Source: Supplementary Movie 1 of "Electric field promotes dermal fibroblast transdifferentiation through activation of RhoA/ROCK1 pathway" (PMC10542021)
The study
The authors culture normal human skin fibroblasts (HSF), expose some to a steady direct-current electric field (EF) of 200 mV/mm, like that at a skin wound, and examine cell movement, myofibroblast and matrix proteins, and RhoA/ROCK1 signalling.

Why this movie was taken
It is the untreated control for the cell-migration experiment; the frames are labelled "NO EF". A companion movie shows cells given EF for 3 h. Cells were filmed by time-lapse on a Zeiss imaging system, one image every 5 min; individual cells were then tracked in ImageJ for speed, displacement and direction. This is a single greyscale transmitted-light panel, apparently phase contrast, with no fluorescent marker mentioned and black bars at the sides. The file has 132 frames but only about 39 distinct images. No clock or scale bar is visible in the frames supplied; the control's exact duration is not stated, but is probably about 3 h.

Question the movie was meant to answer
How do the position, shape and orientation of fibroblasts behave over the recording when no field is applied?

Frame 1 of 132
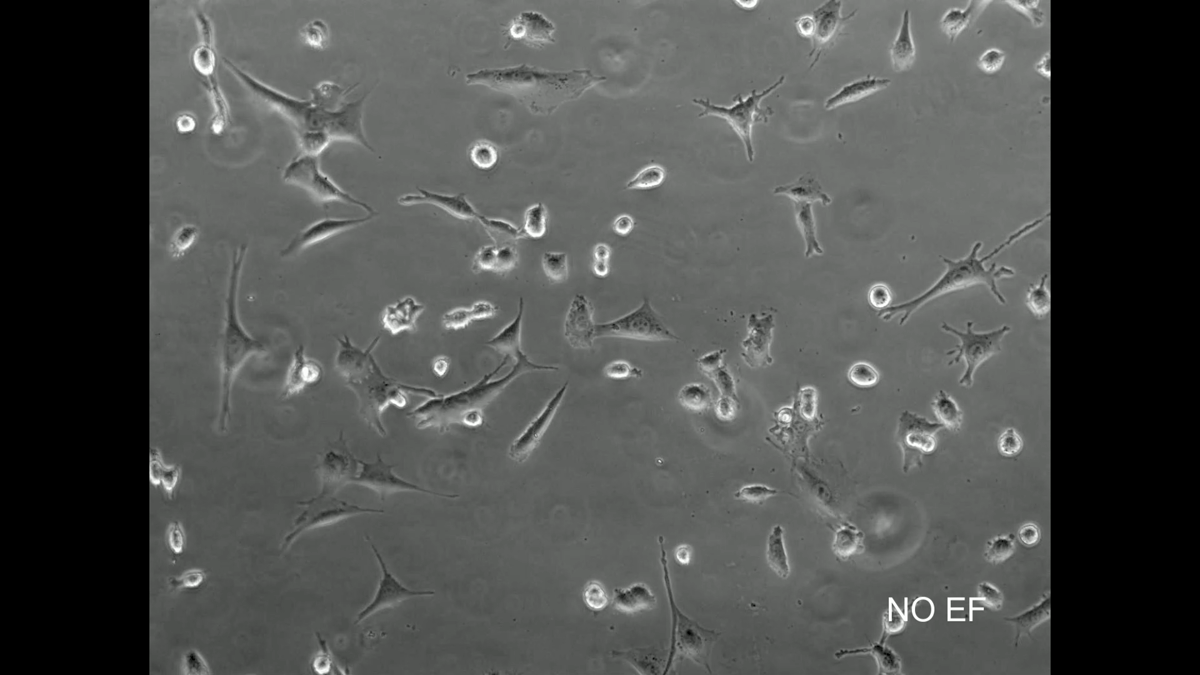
These are human skin fibroblasts, the dermal cells that crawl into wounds and rebuild matrix, plated sparsely enough that most have open substrate around them. A fibroblast moves by polymerising actin to push out a leading edge, gripping the substrate through integrin adhesions, and pulling its rear forward with actomyosin contraction, which RhoA and ROCK promote. Intact skin holds a voltage across the epidermis, and a wound short-circuits it, giving cells a lateral field that may bias this cycle. This control asks what the cells do without that cue: any polarity must come from the cell itself, its neighbours or the substrate.

At the start the population is mixed. Well-spread cells lie flat and phase-dark, some as spindles with two opposed ends, others stellate with several competing protrusions, and a few with a broad, thin lamella. Their long axes point many ways, with no obvious common alignment. Several touch through slender processes, so contact could steer them locally. Many others are round and phase-bright, meaning tall and weakly spread; they are probably still attaching, in mitosis, or dying. Some bright pairs could be dividing cells, but one frame cannot separate these possibilities or show which way any cell is travelling.

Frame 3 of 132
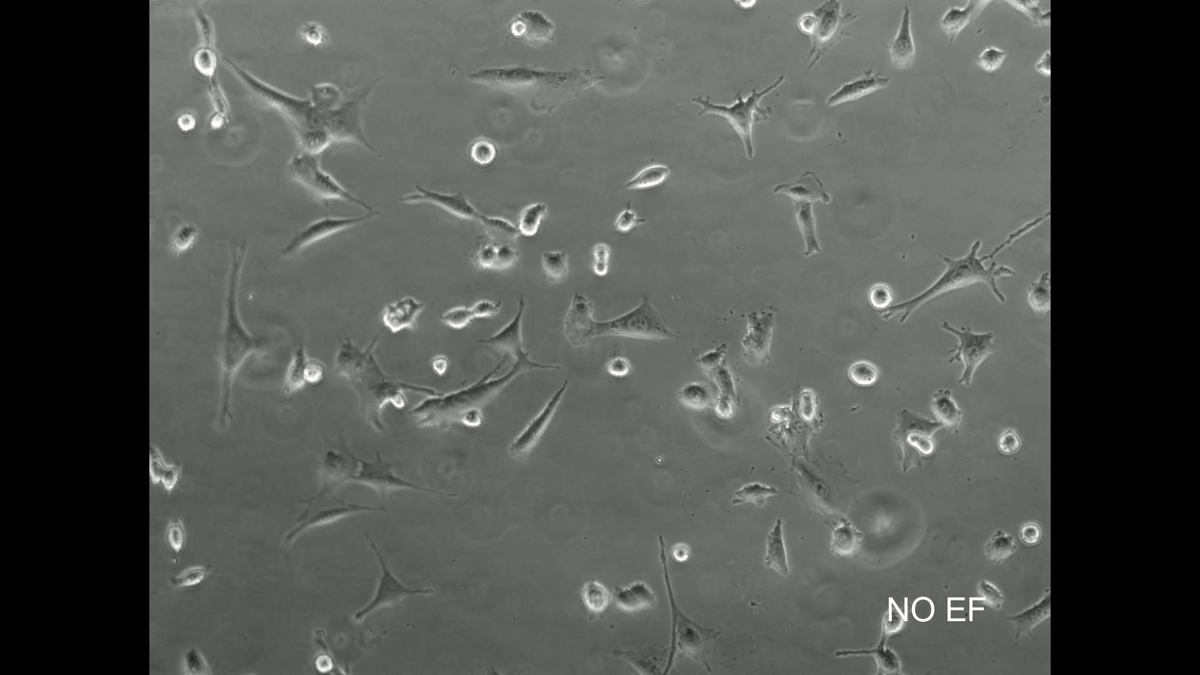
The fibroblasts are testing their surroundings by reshaping their edges, while most cell bodies stay in place. This is probably only one 5-min imaging step, long enough for actin protrusions to form or collapse but short for a fibroblast to crawl a body length.

The least spread cells change most. A small, bright round cell near the centre has put out fine processes on two sides, so at least some round cells are alive and beginning to spread. Another does the reverse: an oval cell pulls in its side protrusion and becomes rounder, probably because a weak adhesion failed and cortical actomyosin contraction won. Elsewhere, a small cell draws out into a pointed triangle, and one cell's ragged front smooths into a fan-like lamella.

The large spindles and stellate cells keep nearly the same axes and positions, probably held by more mature adhesions. The changes show no shared direction so far. The tight bright pair beside the centre remains unresolved.

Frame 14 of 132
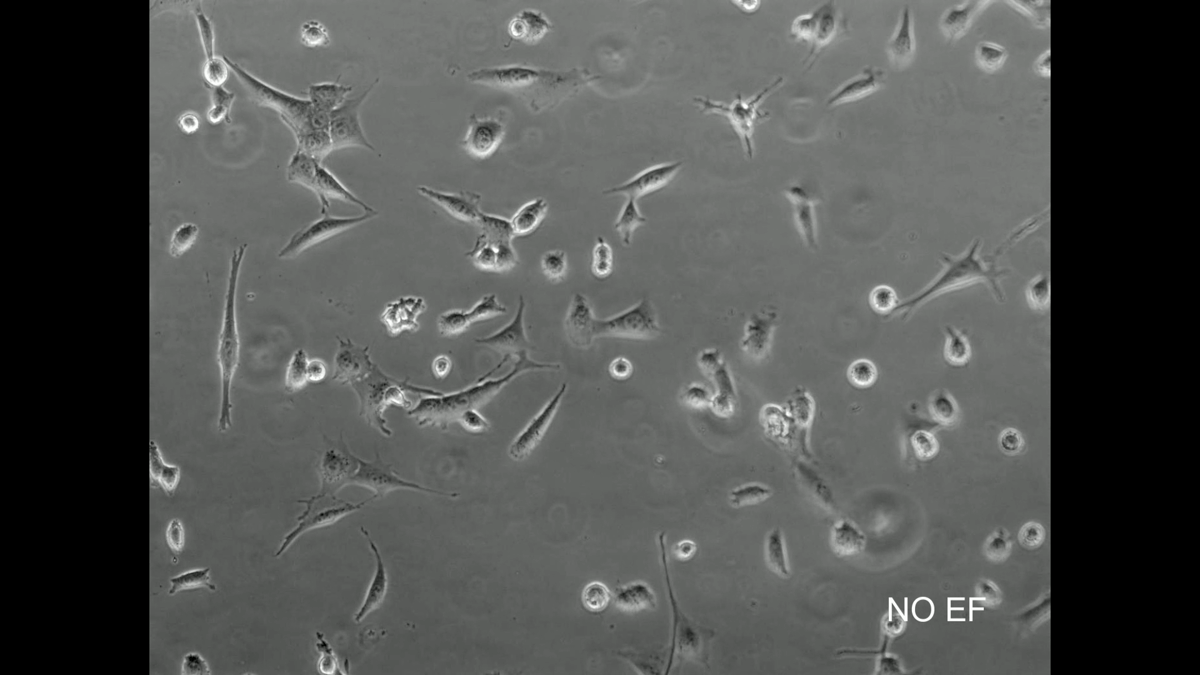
The fibroblasts are sorting out their adhesions one cell at a time: some gain a foothold while others give one up, over roughly 15 min. The round cell above the centre loses its bright rim and flattens until its nucleus shows, so it is gripping the substrate, at least for now. Below it to the right, the small cell that had sent out fine processes becomes triangular and meets an oval neighbour, which stretches into a spindle. The tight bright pair beside the centre loses its waist and becomes one capsule, so it is probably a single cell, although a failed division is possible.

Other cells simplify. The tall cell at the left margin withdraws its side arm and becomes bipolar; a three-armed cell lower left becomes a curved spindle. Probably actomyosin tension peels off the weakest adhesions, leaving a dominant axis. On the right, a stellate cell goes further, losing its arms until it is a bright-rimmed teardrop. This could be simple contraction or rounding before mitosis, when cells dismantle focal adhesions (PMC9106588).

A lobed, apparently blebbing cell persists; its fate is unclear. Axes remain varied, and most bodies have barely moved: reshaping still outpaces migration.

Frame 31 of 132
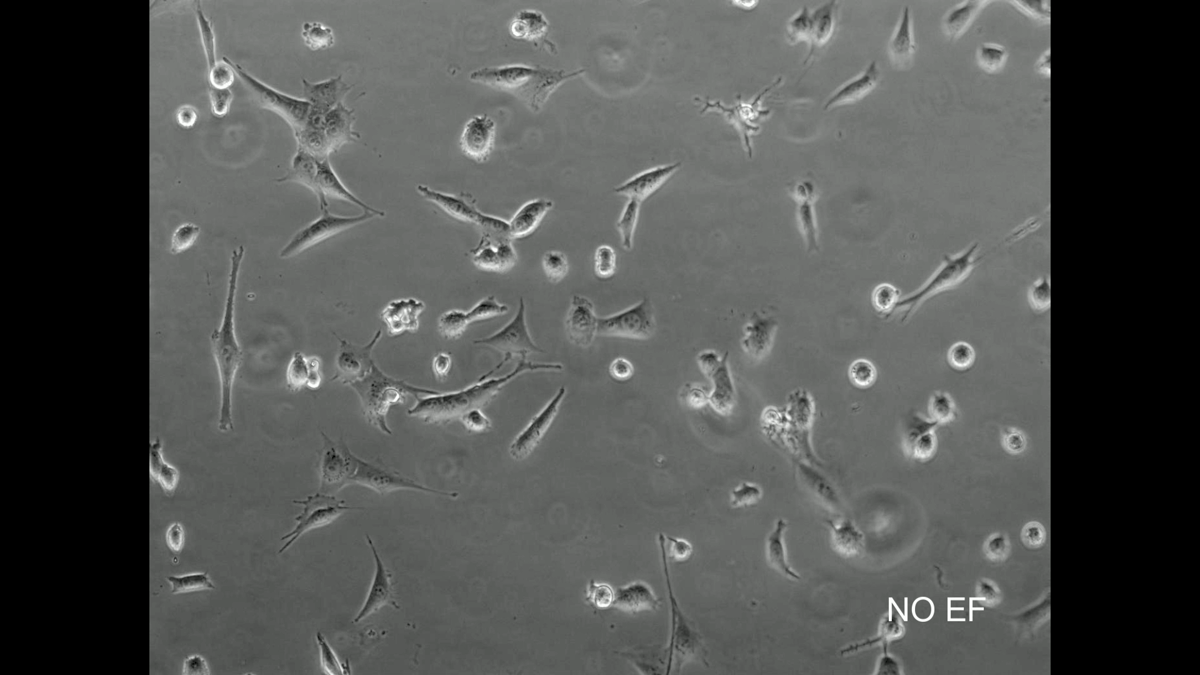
Contraction now overtakes spreading in several fibroblasts over roughly 20 min, and part of it looks like entry into division. On the right, the former stellate cell finishes rounding into a smooth, bright sphere, as in mitotic entry, when Ect2 activates RhoA to stiffen the cortex of HeLa cells (PMC3763371); its chromosomes cannot be seen here. Toward the left margin, a round cell held against a neighbour elongates and pinches into two lobes by the end, probably a division in progress.

In the upper-left cluster, the outer cell loses its two long pointed corners and draws in against its neighbours, leaving fine projections that are probably retraction fibres. That collapse is mostly over midway, as expected when tensed adhesions fail together. The branched cell at upper right also shrinks to a brighter, taller body with thin arms. The cell above the centre, which had flattened, ruffles, blebs and regains a bright rim.

Others gain polarity: the large many-armed cell at right loses side arms and becomes a spindle, an oval cell lower right grows tapered ends, and the curved spindle lower left broadens on one side. These axes differ, and most bodies have hardly travelled, showing no common direction without a field.

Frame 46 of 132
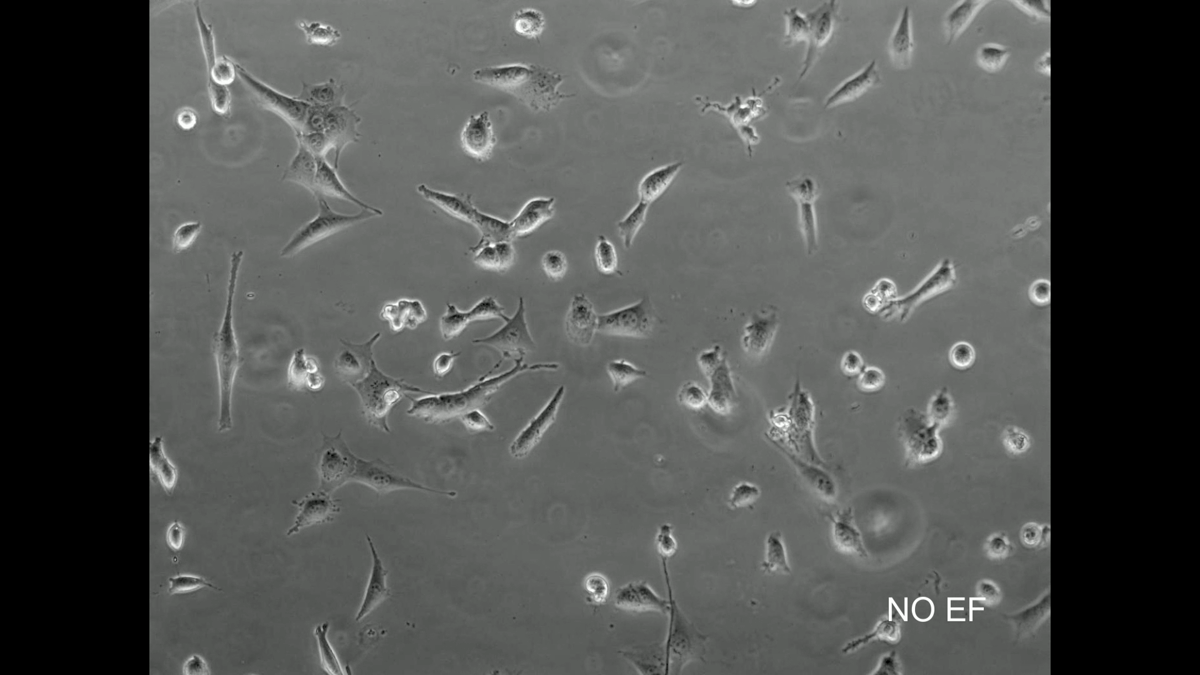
At least one fibroblast completes division here, over roughly 25 min, so some of the bright round cells were in mitosis. The isolated one at right elongates, pinches and blebs at its cortex, then separates into two round daughters. In animal cells RhoA drives this furrow through an actomyosin ring; blebbing fits high cortical tension as the cell splits. The round cell touching the nearby spindle elongates at the same time and ends as two rounded bodies among blebs, and the lobed one toward the left margin resolves into two; both are almost certainly divisions as well. A ragged cell at the right margin loses its processes and becomes a sphere, possibly another entering mitosis.

That spindle's long outer tail gives way early, leaving a fragment on the substrate, and its end becomes blunt: contraction probably tore the membrane before the adhesion let go. In the lower-left group, the outer spindle collapses to a rounded, spiky body within about one imaging step. Elsewhere, the round cell right of centre flattens and grows points, while the upper elongated cell replaces its tapered end with a ruffled lamella. The branched cell at upper right breaks into bright lobes, of unclear fate.

Most bodies stay put, and these changes still share no direction.

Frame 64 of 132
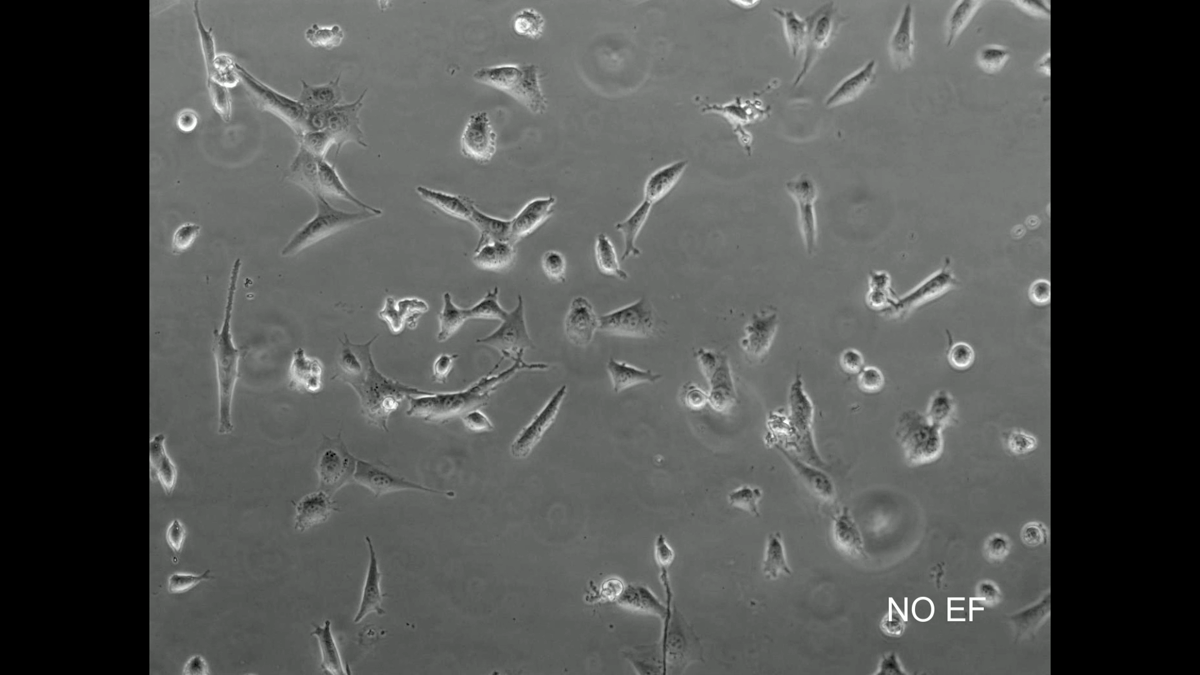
Division and respreading now run alongside the contest between grip and contraction, over roughly 25 min. The round cell on the upper-left spindle elongates, pinches and blebs, then resolves into two bodies, so it too was in mitosis. Of the pair formed beside the spindle at right, the outer daughter loses its roundness and stretches, the first sign of respreading, probably as new adhesions form. The isolated daughters stay round and adjacent.

Other gains are clearest in small cells: the small triangular cell near the centre grows sharper, longer corners, and the oval cell above it draws out a point. In the upper-left cluster, edges that had collapsed push out a corner again, so retraction there was reversible.

Losses can be abrupt: the elongated cell at lower right pulls its long arm into a round body within about one imaging step, probably because a strained adhesion failed. The upper elongated cell narrows its ruffled lamella, which therefore did not lead to travel. The branched cell at upper right regains a more continuous body, so the earlier lobes do not prove that it was breaking up. With no field, these changes still point in different directions.

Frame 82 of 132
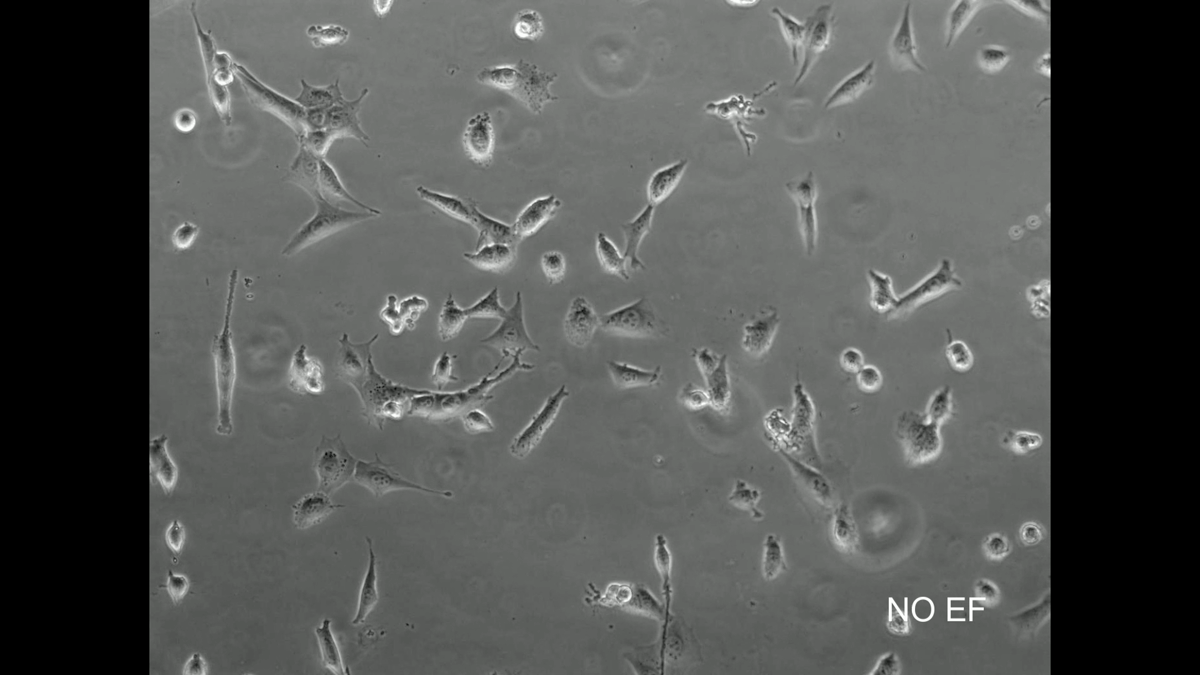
Without a field, the fibroblasts keep dividing, respreading and changing grip without settling on a common heading over roughly 25 min. At the right margin, the round cell stretches into a short rod, pinches and breaks into blebbing lobes, almost certainly a division cut by the edge of view. The sphere that came from the stellate cell begins to elongate only at the end, after roughly 90 min round, which is slow if it was in mitosis all that time.

Daughters recover at different rates. Beside the spindle at right, one has flattened into an angular body while the other stays rounder, and on the upper-left spindle the upper daughter loses its bright rim. The isolated pair stays round and together. The oval cell near the centre extends a foot and touches its spindle neighbour.

The upper elongated cell pushes its ruffled end back out into a broad, ragged lamella on the same side as before. Its polarity therefore survived the earlier narrowing, perhaps because the actin machinery stayed biased to that end, yet the body barely advances. The round cell at the lower centre shows two bright lobes, a possible division, though blebbing is not excluded. The upper-right branched cell thins into beaded arms again, so its apparent recovery did not last.

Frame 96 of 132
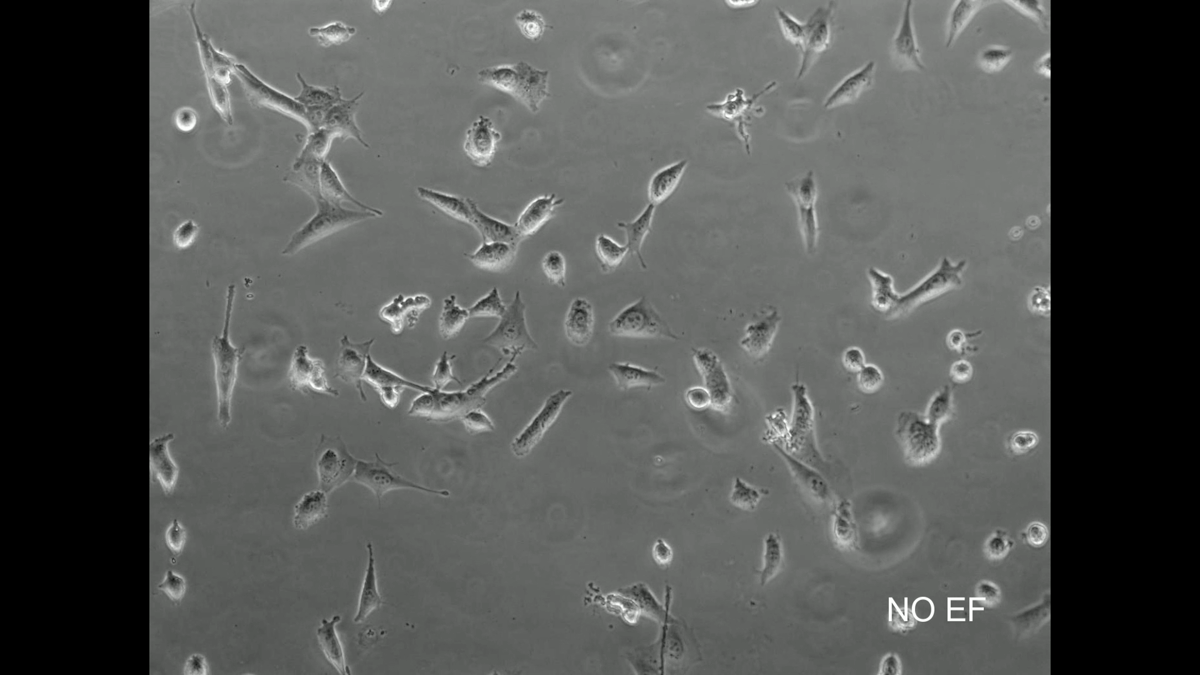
One fibroblast divides while adhesions under tension fail in several others, over roughly 20 min. At right, the cell that was stellate at the start and then rounded up now furrows, blebs and separates into two round daughters with a clear gap between them. Its earlier loss of arms was therefore probably preparation for mitosis, so not every collapse here is a failed grip. On the upper-left spindle the upper daughter flattens against its neighbour; the isolated daughters remain round.

The other collapses follow each cell's own attachments, not a shared axis. The lower-centre spindle drops its long lower process within about one imaging step and shortens to an oval, as expected when a strained anchor lets go. In the curved chain left of centre, the broad, flat cell holds until late, then pulls in its lamella, leaving narrower bodies joined by a thin strand. The tall spindle at left shortens its upper tail more gradually. Near the centre, an oval and a triangular cell lose their bridge early and a gap opens, possibly contact inhibition of locomotion, though simple retraction would do.

The lower-centre cell whose two lobes I called a possible division becomes ragged instead, favouring blebbing or damage.

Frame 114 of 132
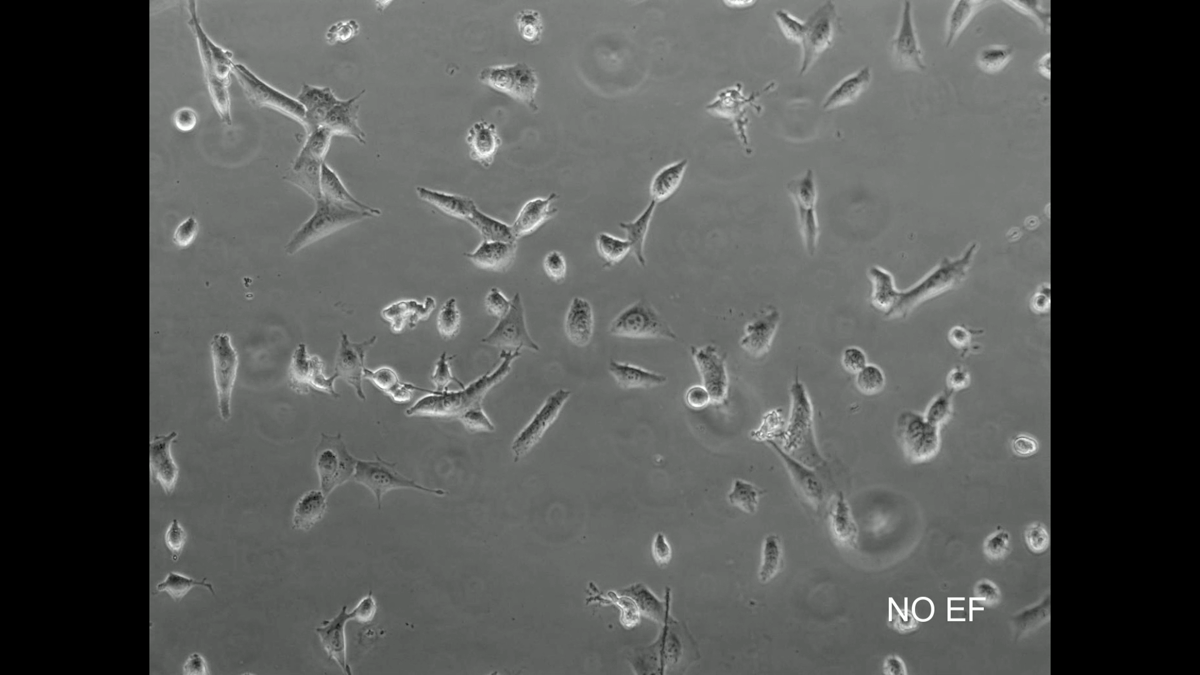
Contraction wins in several more fibroblasts over roughly 25 min, at different times and along different axes, as expected if each cell's own adhesions fail rather than a shared cue acting. The lower-left spindle drops its long upper process within about one imaging step and draws into a rounded body against its neighbour. The tall spindle at left holds its tail until late, then loses about a quarter of its length in one step, so its earlier gradual shortening ended in abrupt release. In the curved chain, one cell rounds up late but stays tethered by a thin strand. Near the centre, a bridge between two small cells breaks early and both contract.

The upper elongated cell loses its ragged points early, leaving a smaller, smooth fan with one trailing tip. The fan faces the same side as before, so polarity persists without travel.

Protrusion continues elsewhere: a small cell near the left margin grows opposed processes late, and the spindle at right lengthens its outer end. Daughters that have neighbours begin to use them: the lower one of the latest pair gains a thin link to the cell below. The isolated pair stays joined and round, its bright rims fading by about half with no processes and little growth in outline. Most bodies have barely travelled, with no common heading.

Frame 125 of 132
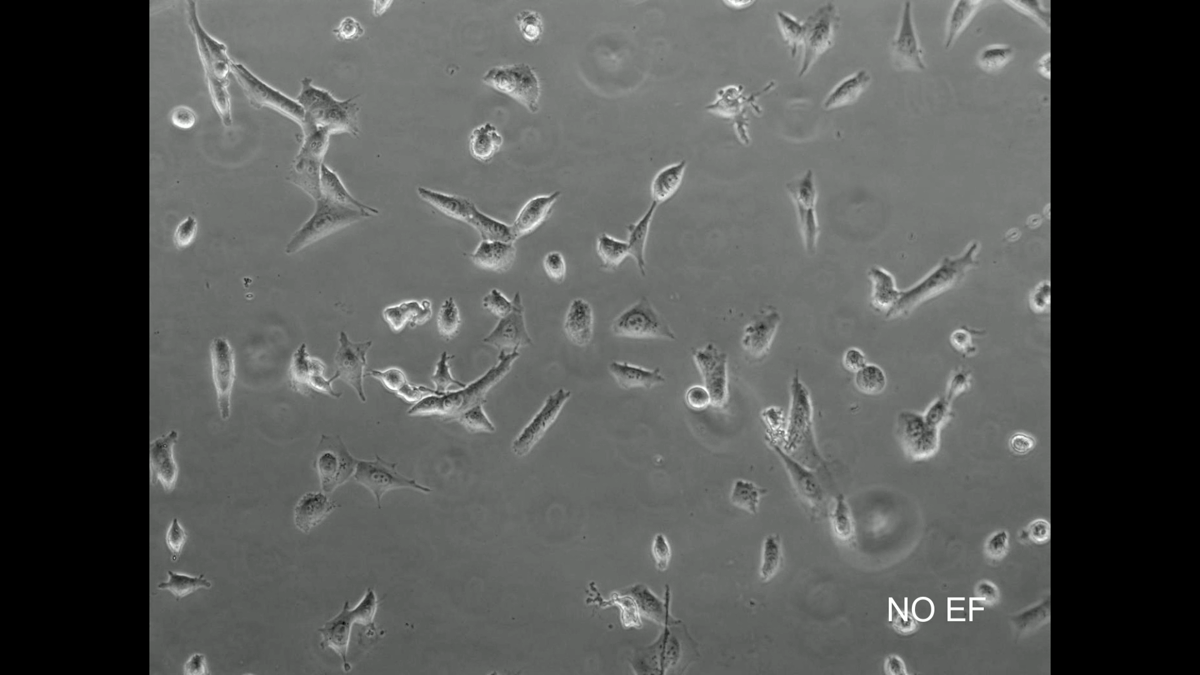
The fibroblasts are mostly trimming or regrowing edges over roughly 15 min, with neither spreading nor contraction dominating. In the lower-left pair, the bright round cell flattens against its spindle neighbour and becomes angular, so it was alive and able to attach; meanwhile that neighbour pulls its long lower process up to a short tip. Nearby, the stellate cell shortens its longest arm more gradually, suggesting serial release of adhesions rather than one abrupt failure.

Some cells simplify: near the centre, the cell linking two others loses its side spikes, and the ruffled member of the group to its left tapers to a smooth point. The upper elongated cell keeps its smooth fan on the same side and shortens the trailing tip, but its body still does not advance.

The blebbing cell above centre now has fewer, larger lobes on one side; its fate remains unclear. Of the latest daughters at right, the lower one stretches along its link to the cell below, an early step of respreading, while the upper stays rounder. The isolated daughters still show no processes; both are dim and granular, and the smaller shrinks abruptly at the end, which fits poor health better than normal spreading. With no field, edges turn over without a shared axis or much net travel.

